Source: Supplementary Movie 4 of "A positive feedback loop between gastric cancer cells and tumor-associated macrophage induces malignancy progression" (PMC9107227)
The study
The authors use cultured human gastric cancer cells, human blood-derived macrophages, patient tissue and mouse tumours to study signalling between cancer cells and macrophages, including the secreted chemokine CXCL8 (IL-8) and its receptors CXCR1 and CXCR2.

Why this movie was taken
It is part of a cell-motility test in which the receptors are knocked down by siRNA. Gastric cancer cells (HGC-27 or NUGC3; the file does not say which) were seeded on Matrigel-coated six-well plates and filmed by phase contrast, with no fluorescent marker. Three panels: top left, control (Ctrl); top right, recombinant human CXCL8 (50 ng/ml in the paper's related experiment); bottom left, CXCL8 plus siRNA against CXCR1/2. The bottom right is empty. According to the methods, images were taken every 10 min for 48 h, which fits the 289 frames. No clock or scale bar is visible.

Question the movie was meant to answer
Does the movement of the cells differ between control, CXCL8, and CXCL8 with CXCR1/2 knockdown?

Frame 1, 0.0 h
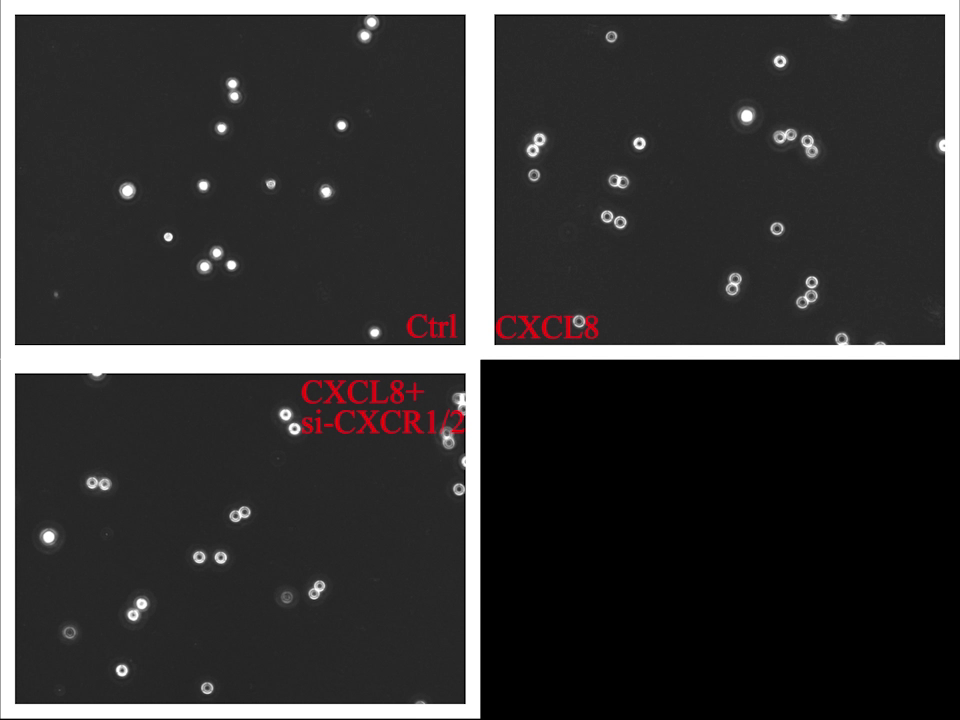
These are human gastric cancer cells freshly settled on Matrigel, a basement-membrane gel rich in laminin and collagen IV. Cells like these normally grip such a matrix through integrins, flatten, and crawl by pushing out actin-driven protrusions at the front while myosin contraction retracts the rear. CXCL8 could tune that machinery: in other cells its receptors, CXCR1 and CXCR2, signal through Gi proteins to PI3K and Rac-type regulators of actin. If the chemokine is simply mixed into the medium, as seems likely, there is no imposed gradient, so the test is of how much the cells move rather than of directed chemotaxis. Knocking down both receptors asks whether any CXCL8 effect passes through them.

At the start, the cells in all three conditions are still round, with bright phase halos and no visible lamellipodia or tails, so they have not yet spread or polarised. They lie sparsely, singly or in pairs and small clusters; the pairs could be incompletely separated cells or recent daughters, and one frame cannot say which. Control cells look solid and the others ring-like, most likely a focus difference rather than a CXCL8 response. The control field also holds fewer cells, which matters if contacts or division influence later movement.

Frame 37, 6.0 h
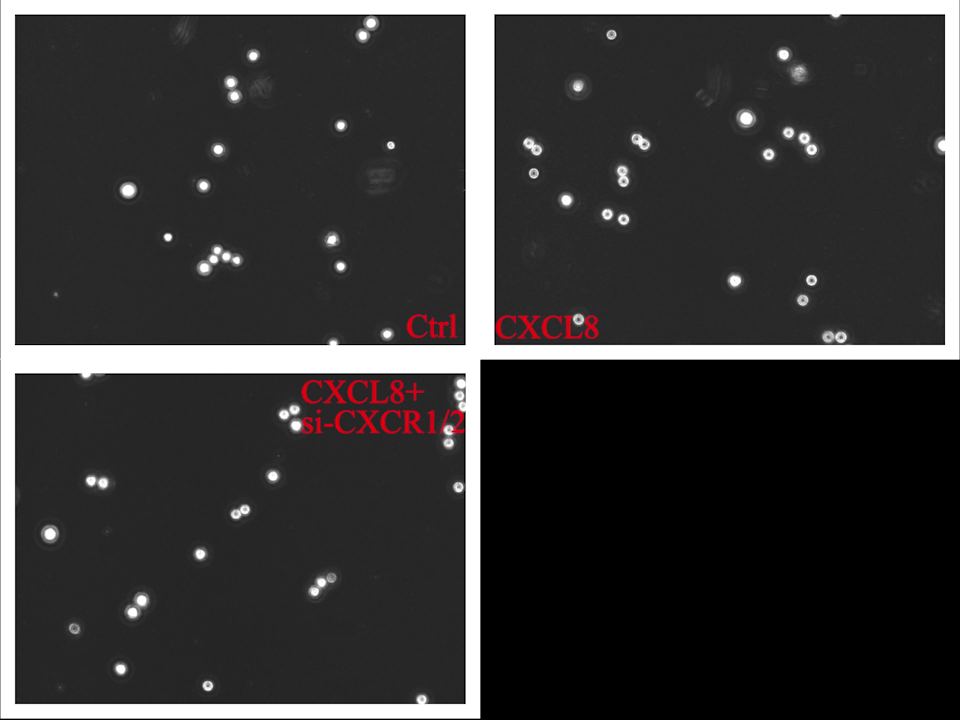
The gastric cancer cells are already moving, but without flattening: after 6 h all three conditions are still round, with no resolved lamellipodia or tails. Movement is patchy. With CXCL8, one cell leaves its partner, another leaves a trio for a cell at the field edge, and a singlet passes that trio and leaves the field between 1.5 and 3 h. With CXCR1/2 knockdown, one cell leaves its neighbour, touches a nearby pair by 2 h, then moves on past it. Neighbours stay put, which argues against stage drift. The cells may crawl on weak adhesions, though passive rolling is possible. Control cells also shift, but drifting bodies suggest unattached cells, so gains in its lower cluster may be settling.

A touching CXCL8 pair coalesces into one round body between 4.2 and 4.5 h and stays so. Its outline is about one and a half times a single cell's, close to the 1.6 expected if two volumes join in one sphere, so fusion or regression of unfinished cytokinesis is likely, although partial stacking remains possible. Two single CXCL8 cells become close pairs of smaller cells by 6 h, and one knockdown cell probably does too, suggesting division. So far, receptor knockdown has not abolished movement, and no clear CXCL8 effect stands out.

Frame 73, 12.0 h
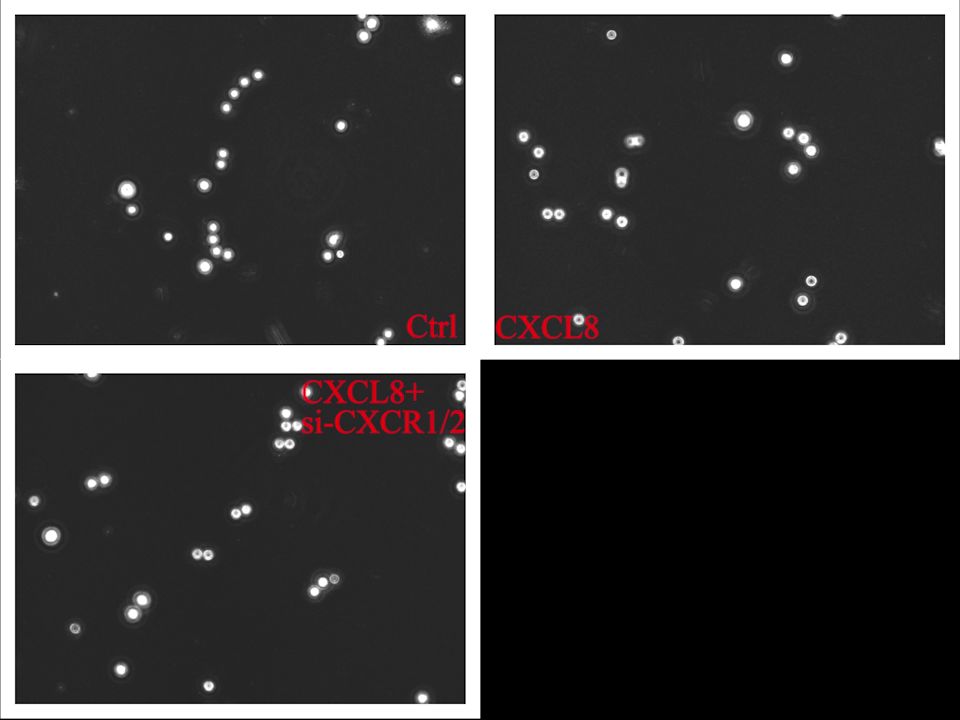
The gastric cancer cells are dividing while still round, so proliferation does not wait for spreading and now adds to the apparent rearrangement. With receptor knockdown, a lone cell climbs toward a trio, becomes two between 9 and 10 h, and both daughters sit beside it by 12 h; another divides almost in place by 11 h. A control singlet also becomes two by 10 h, and a control pair grows to a chain of four, probably by division, though drifting control cells could contribute.

With CXCL8, a cell stays put until 8 h, then closes on a neighbouring trio within about two hours and stays there. Another becomes two at 10 h, appears as one large cell at 11 h, then two again, most likely sisters stacking vertically. Two other pairs also overlap by 12 h, suggesting cell–cell adhesion outcompetes matrix grip. Movement persists after knockdown, with no clear separation between conditions.

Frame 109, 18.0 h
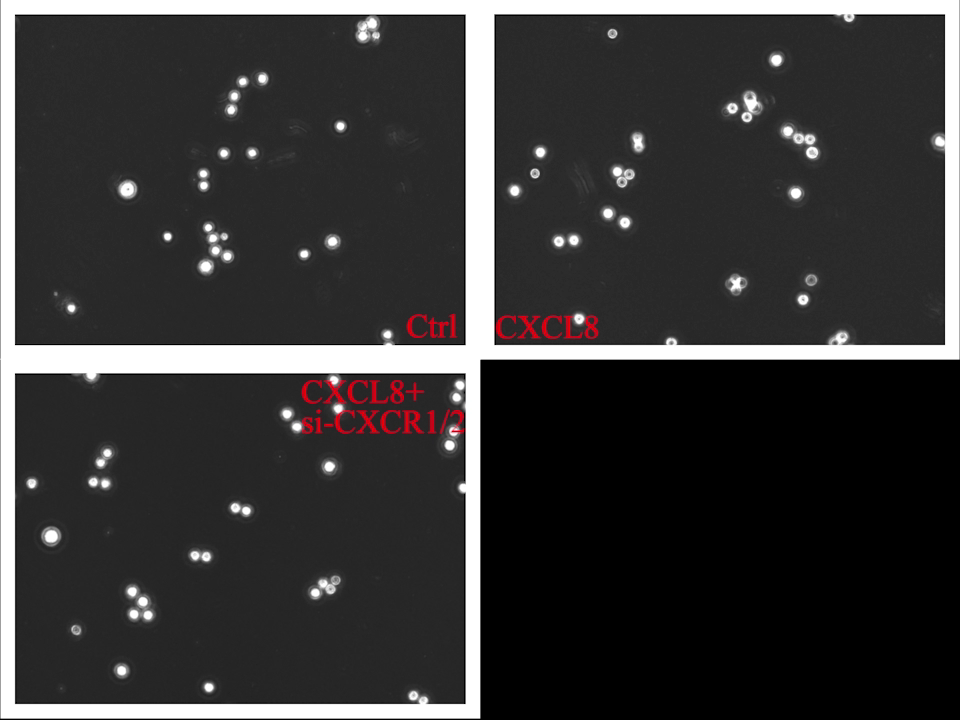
The gastric cancer cells are still dividing and moving while round, and some break contacts as readily as they make them. With receptor knockdown, a five-cell cluster disperses from about 15 h: one cell leaves alone, and two others move off as a pair that coalesces into one large round body by 16.5 h and stays single. Two large neighbours become four cells by 13.5 h.

With CXCL8, a large cell opens into about four bodies at 15.2 h and six by 16 h. The body formed when a pair merged at 4.3 h, single for over 13 h, opens into four by 17.8 h. Successive cell cycles cannot fit so short a time, so multipolar division of polyploid cells is plausible; in heat-stressed cancer cells, polyploids made by fusion or failed cytokinesis divide multipolarly more often than bipolarly (PMC6721694). If the merged pair was only stacked, two simultaneous divisions would also give four. One CXCL8 pair separates, then rejoins, and a control cell repeatedly touches and leaves its neighbour, suggesting weak, reversible adhesion in place of the dominant cell–cell adhesion I proposed. A few small, dim cells neither move nor divide and may be dying. Knockdown still does not visibly stop motility.

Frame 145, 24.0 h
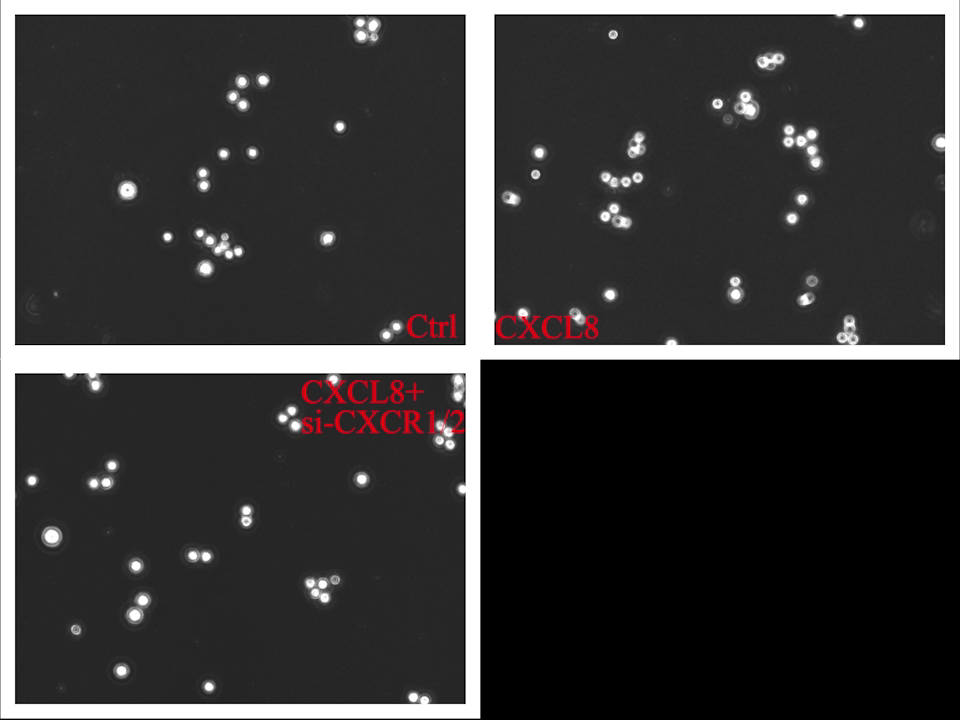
The gastric cancer cells enter a burst of division that is most obvious with CXCL8. One large cell becomes a lasting pair by 20 h, two neighbours become four cells by 21 h, and a trio becomes four by 19 h, then loosens into a chain. Control and receptor-knockdown cells show fewer probable divisions, including late gains in the control lower cluster and a fifth cell in a knockdown group at 20 h. CXCL8 signalling through CXCR1/2 could promote proliferation, but one field with different starting density and cell-cycle stages cannot establish that.

The four-bodied CXCL8 cell resolves into one large and one small body by 19.8 h and stays so; this weakens the fragmentation reading and fits multipolar division with some daughters fusing back. After knockdown, two touching cells coalesce into one larger body between 22.7 and 23.3 h, so merging is not confined to CXCL8.

Rounded cells still travel. CXCL8 partners part within an hour. A knockdown cell leaves a group of four at about 20.7 h and moves stepwise some six cell diameters to the field edge by 22.7 h, a good candidate for crawling. Most control cells hold position, but a small one leaves its neighbour, skims the lower cluster and crosses the field out of view by 20.8 h, probably sliding. Motility after knockdown is reduced at most, not abolished.

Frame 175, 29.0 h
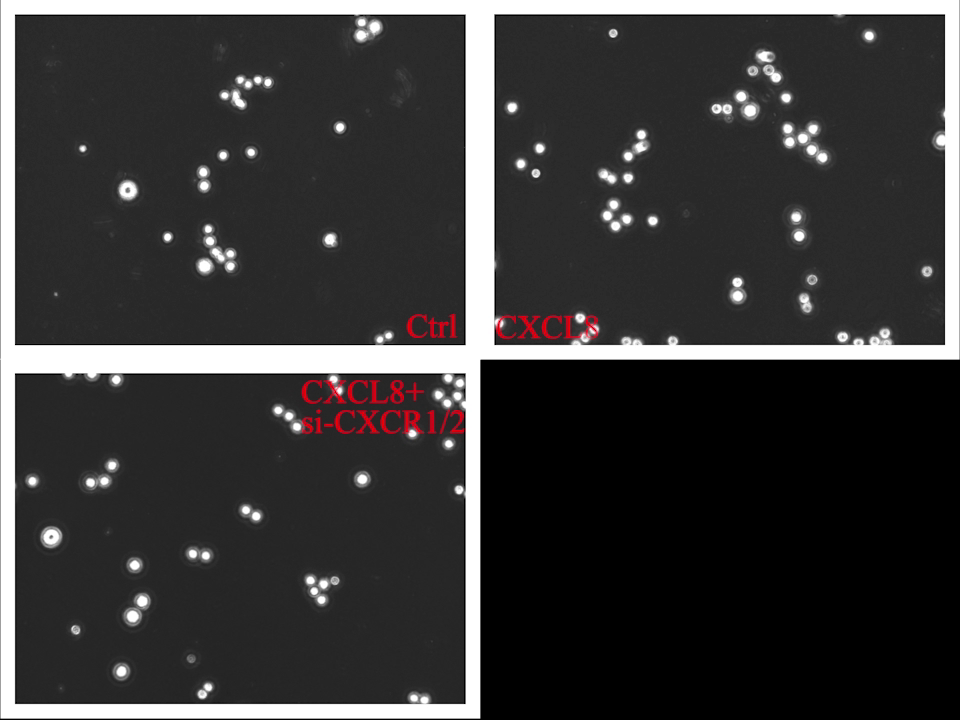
The gastric cancer cells now show their clearest difference in movement: CXCL8-treated cells keep exchanging neighbours, while most control and knockdown cells hold position. With CXCL8, a cell leaves a four-cell chain by 24.8 h, reaches the cluster below by 26.5 h, then moves clear of it by 29 h. Another emerges from an overlapping group and pairs with a nearby single cell by 27.3 h. Such short-lived contacts fit weak adhesion plus active contractility, which CXCR1/2 signalling could raise. Knockdown cells can still move, though: a trio opens into a chain by 26.5 h and the group at the field edge rearranges. Residual receptor or receptor-independent motility could explain this.

Division continues in every condition. A large CXCL8 cell becomes two by 24.8 h and a knockdown cell by 27.3 h. The upper control group grows from four cells to about seven, mainly after 27.3 h, probably by near-synchronous division, though drifting cells may have settled there. This weakens my suggestion that CXCL8 drove the earlier division burst; cell-cycle timing could explain it.

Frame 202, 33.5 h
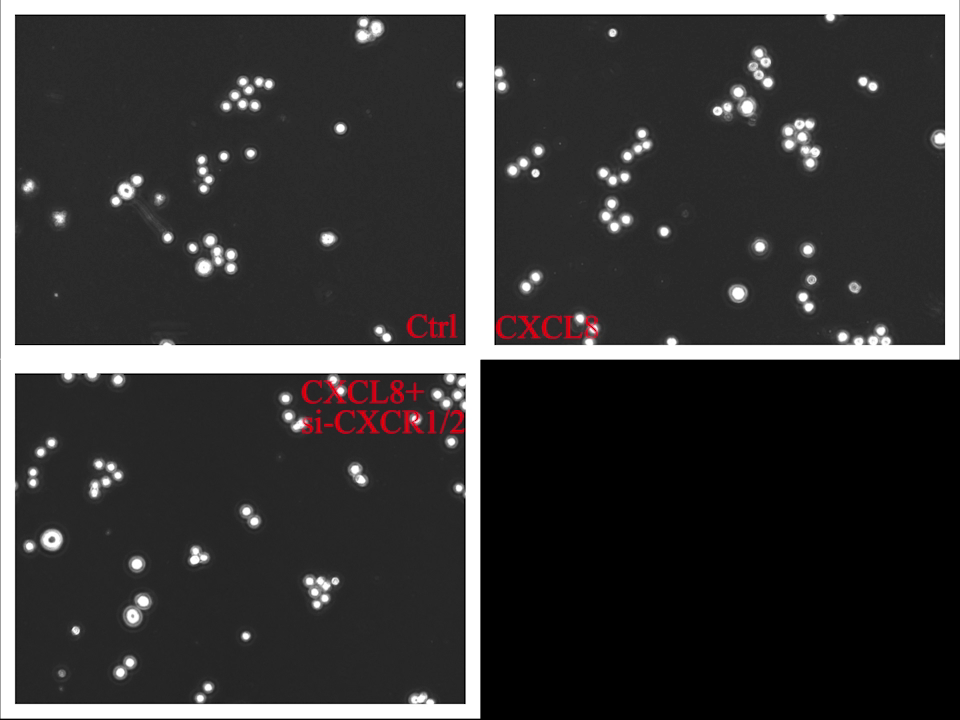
The gastric cancer cells now show faulty division in knockdown and control as well, so it does not depend on added CXCL8 or on this receptor pathway. A large knockdown cell opens into about four bodies at 29.3 h and recombines into two by 31.3 h. The knockdown body made when a pair merged near 16.3 h opens into three at about 31 h, then partly recombines. The large ring-like control cell breaks into about four bodies between 32.0 and 32.8 h; by 33.2 h a smaller ring remains between two new cells, so these are its daughters rather than settlers. With CXCL8, the small partner of a large cell is drawn back into it through a shared waist between 30.7 and 31.0 h, which fits regression of an unfinished cleavage or fusion better than stacking.

Ordinary proliferation continues, conspicuously after knockdown, where a trio grows to about six, further weakening the idea that CXCR1/2 drove the earlier CXCL8 burst. A CXCL8 singlet becomes a pair by 30.7 h and a six-cell group reaches eight after 32.7 h.

CXCL8 cells still travel: one skirts a cluster, crosses some fifteen cell diameters of open matrix and leaves the field by 32.5 h, and a pair reorients and ends widely apart. Most established clusters stay put, and loose material drifts through the control field.

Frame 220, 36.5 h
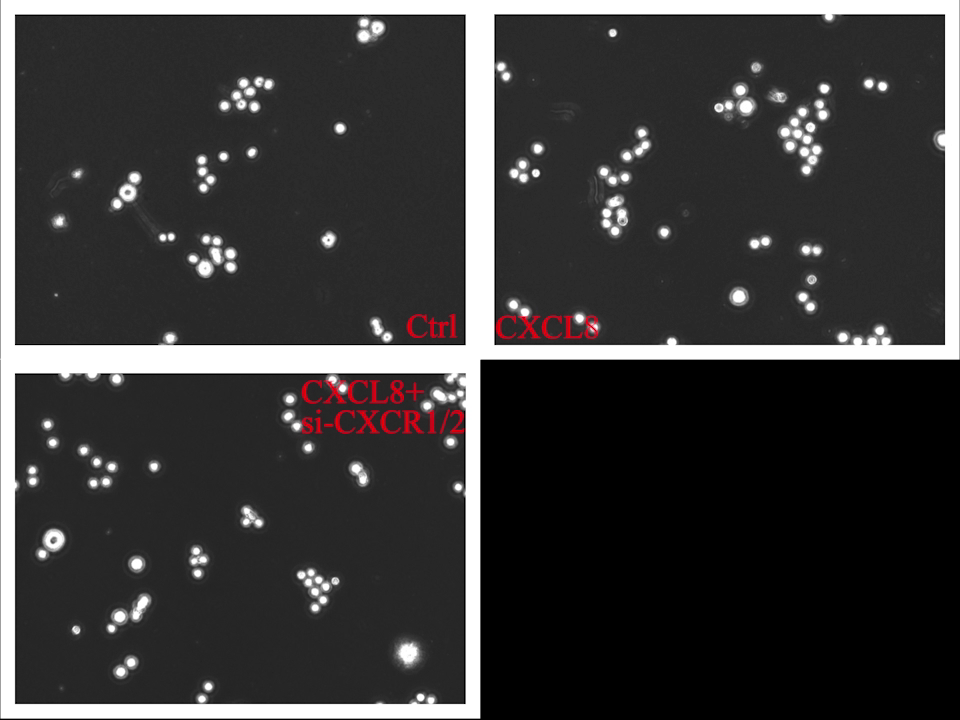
The gastric cancer cells are now joining and leaving clusters both with CXCL8 and after receptor knockdown, narrowing the motility difference I noted earlier. With CXCL8, most of a five-cell chain shifts several cell diameters within half an hour, meets the cluster beside it by 35 h and stays attached, leaving a dim cell behind. Cell–cell adhesion could carry the group together, but so fast a shared jump may be passive sliding on weak matrix grip.

Knockdown cells also travel: a singlet crosses open matrix to join a triangular cluster by 35.5 h, while the upper group loosens and releases one cell by 34.7 h.

Proliferation continues in all conditions. Two CXCL8 singlets become pairs, by 35.5 h and 36.5 h, a knockdown pair becomes four, and a control singlet splits by 35.5 h. The large, now ring-like knockdown body that formed by merging near 23 h breaks into about four bodies from 34.5 h, then resolves into one large and some smaller cells by 35.2 h. Merging, a delay of roughly 11 h, several bodies at once and partial recombination repeat the course of the merged CXCL8 pair, which fits multipolar division of a polyploid cell better than fragmentation.

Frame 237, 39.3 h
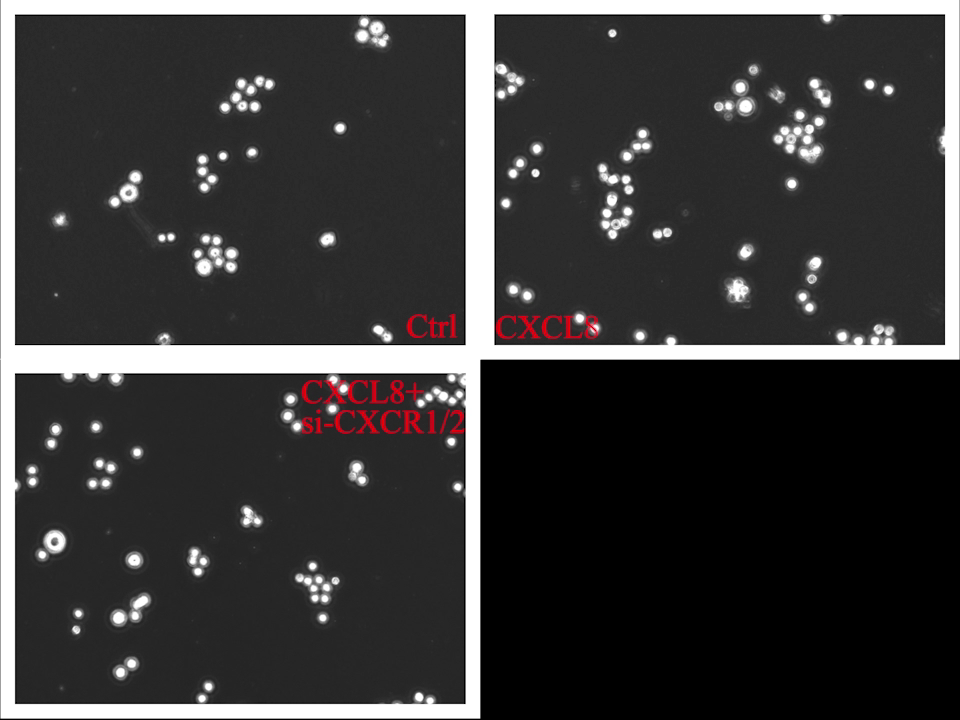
The gastric cancer cells again trade neighbours in both the CXCL8 and the knockdown fields, while established control cells barely move, so receptor knockdown still has not brought motility down to the control level. After knockdown, the cell released by the upper group travels back toward it by 37.5 h and then stalls. A small cell leaves a large partner and moves steadily, fastest after 38.3 h, until it sits beside a dim cell. This independent, sustained path favours active crawling over passive sliding. The triangular cluster also loosens, pushing out a cell at each end.

With CXCL8, one cell leaves the right-hand cluster by 37 h, two pairs come to overlap, and a singlet becomes two after 38.8 h. The long-stationary large cell that took its small partner back at 31 h is still one round body at 39.2 h and turns many-lobed by 39.3 h. It opened into four bodies once before, at 17.8 h, so a second multipolar division about 21 h later is more likely than death-related blebbing, and its continuous presence rules out a floating clump that has just landed.

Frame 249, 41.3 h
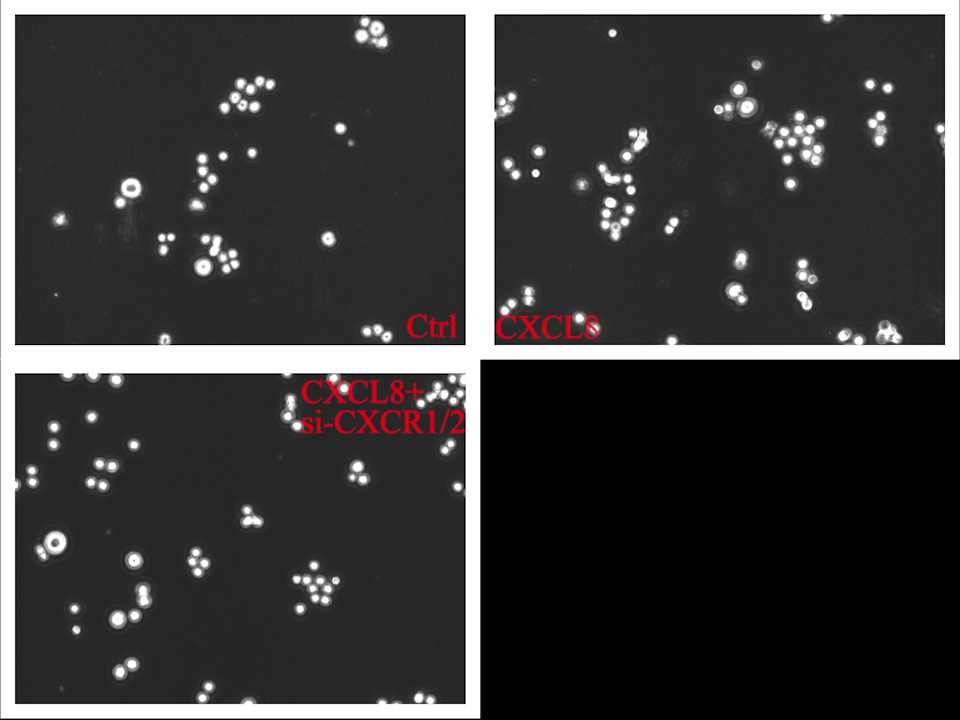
The gastric cancer cells add to the evidence for faulty division. The many-lobed CXCL8 body condenses into about three bodies by 40 h, then a large and a smaller one by 41.3 h, in the same place. As after its first break-up, this fits multipolar division with incomplete cytokinesis better than death. In control, one of the two cells budded off by the large ring-like cell at 32–33 h merges back into it by 40.0 h, passing through a shared waist and leaving one larger, oval outline. Regression through a persistent bridge or fusion suits that shape better than stacking; engulfment is also possible.

With CXCL8, a small group beside the right-hand cluster shifts together several cell diameters between 41 and 41.3 h while the cluster stays put, again suggesting adhesion within the group but weak grip on the matrix. Movement is not confined to this field: a control cell leaves the lower cluster for a nearby pair, and after knockdown the lowest cell of the triangular cluster moves sideways by 40.7 h. A control pair becomes three and a knockdown singlet becomes two, probably by division.

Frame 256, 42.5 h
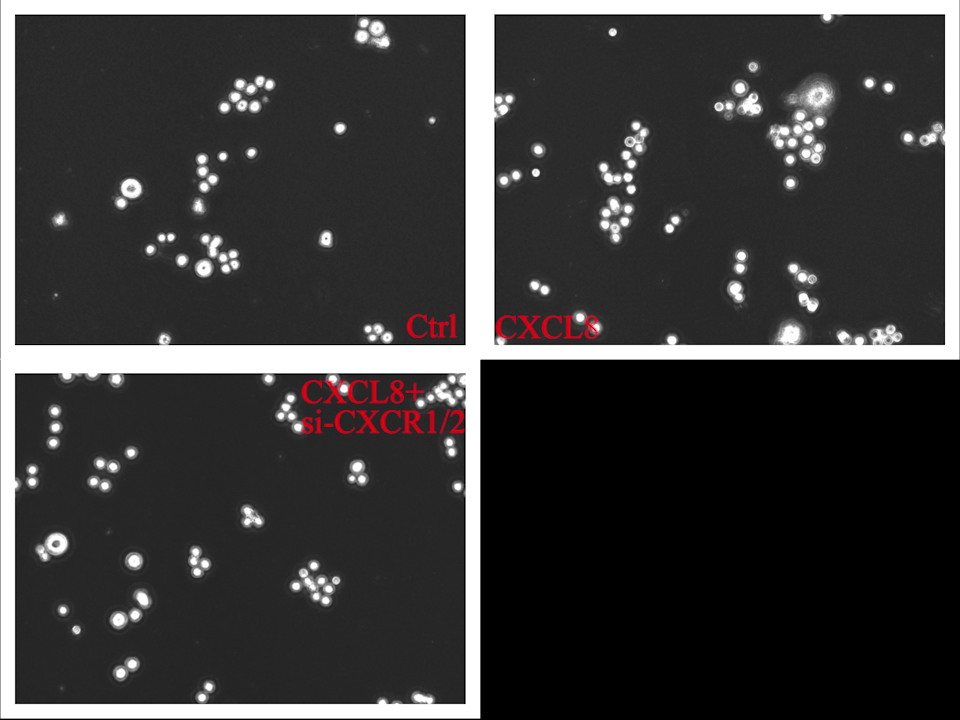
Fluid movement is now displacing some of the gastric cancer cells, so not every shift reflects crawling. With CXCL8, large irregular aggregates, probably floating dead cells or debris-laden clumps, enter from 41.5 h; one crosses the field and another lodges above the right-hand cluster. Over the same 20 min, a nearby four-cell group bunches up, moves to the field edge and reopens as a chain, while the pair above it stays put. Collision or local flow acting on weakly anchored cells is the likeliest cause. This strengthens passive sliding for the earlier sudden group jumps and makes the CXCL8 motility advantage less certain.

Knockdown cells show a better candidate for crawling: a singlet crosses open matrix to join a pair by about 42.3 h.

A large CXCL8 cell gives way to several smaller bodies between 42.2 and 42.5 h, again consistent with multipolar division, though fragmentation remains possible. A knockdown group at the upper edge resolves into about four cells, by division or unstacking. A control cell appears abruptly beside the lower cluster, probably by settling.

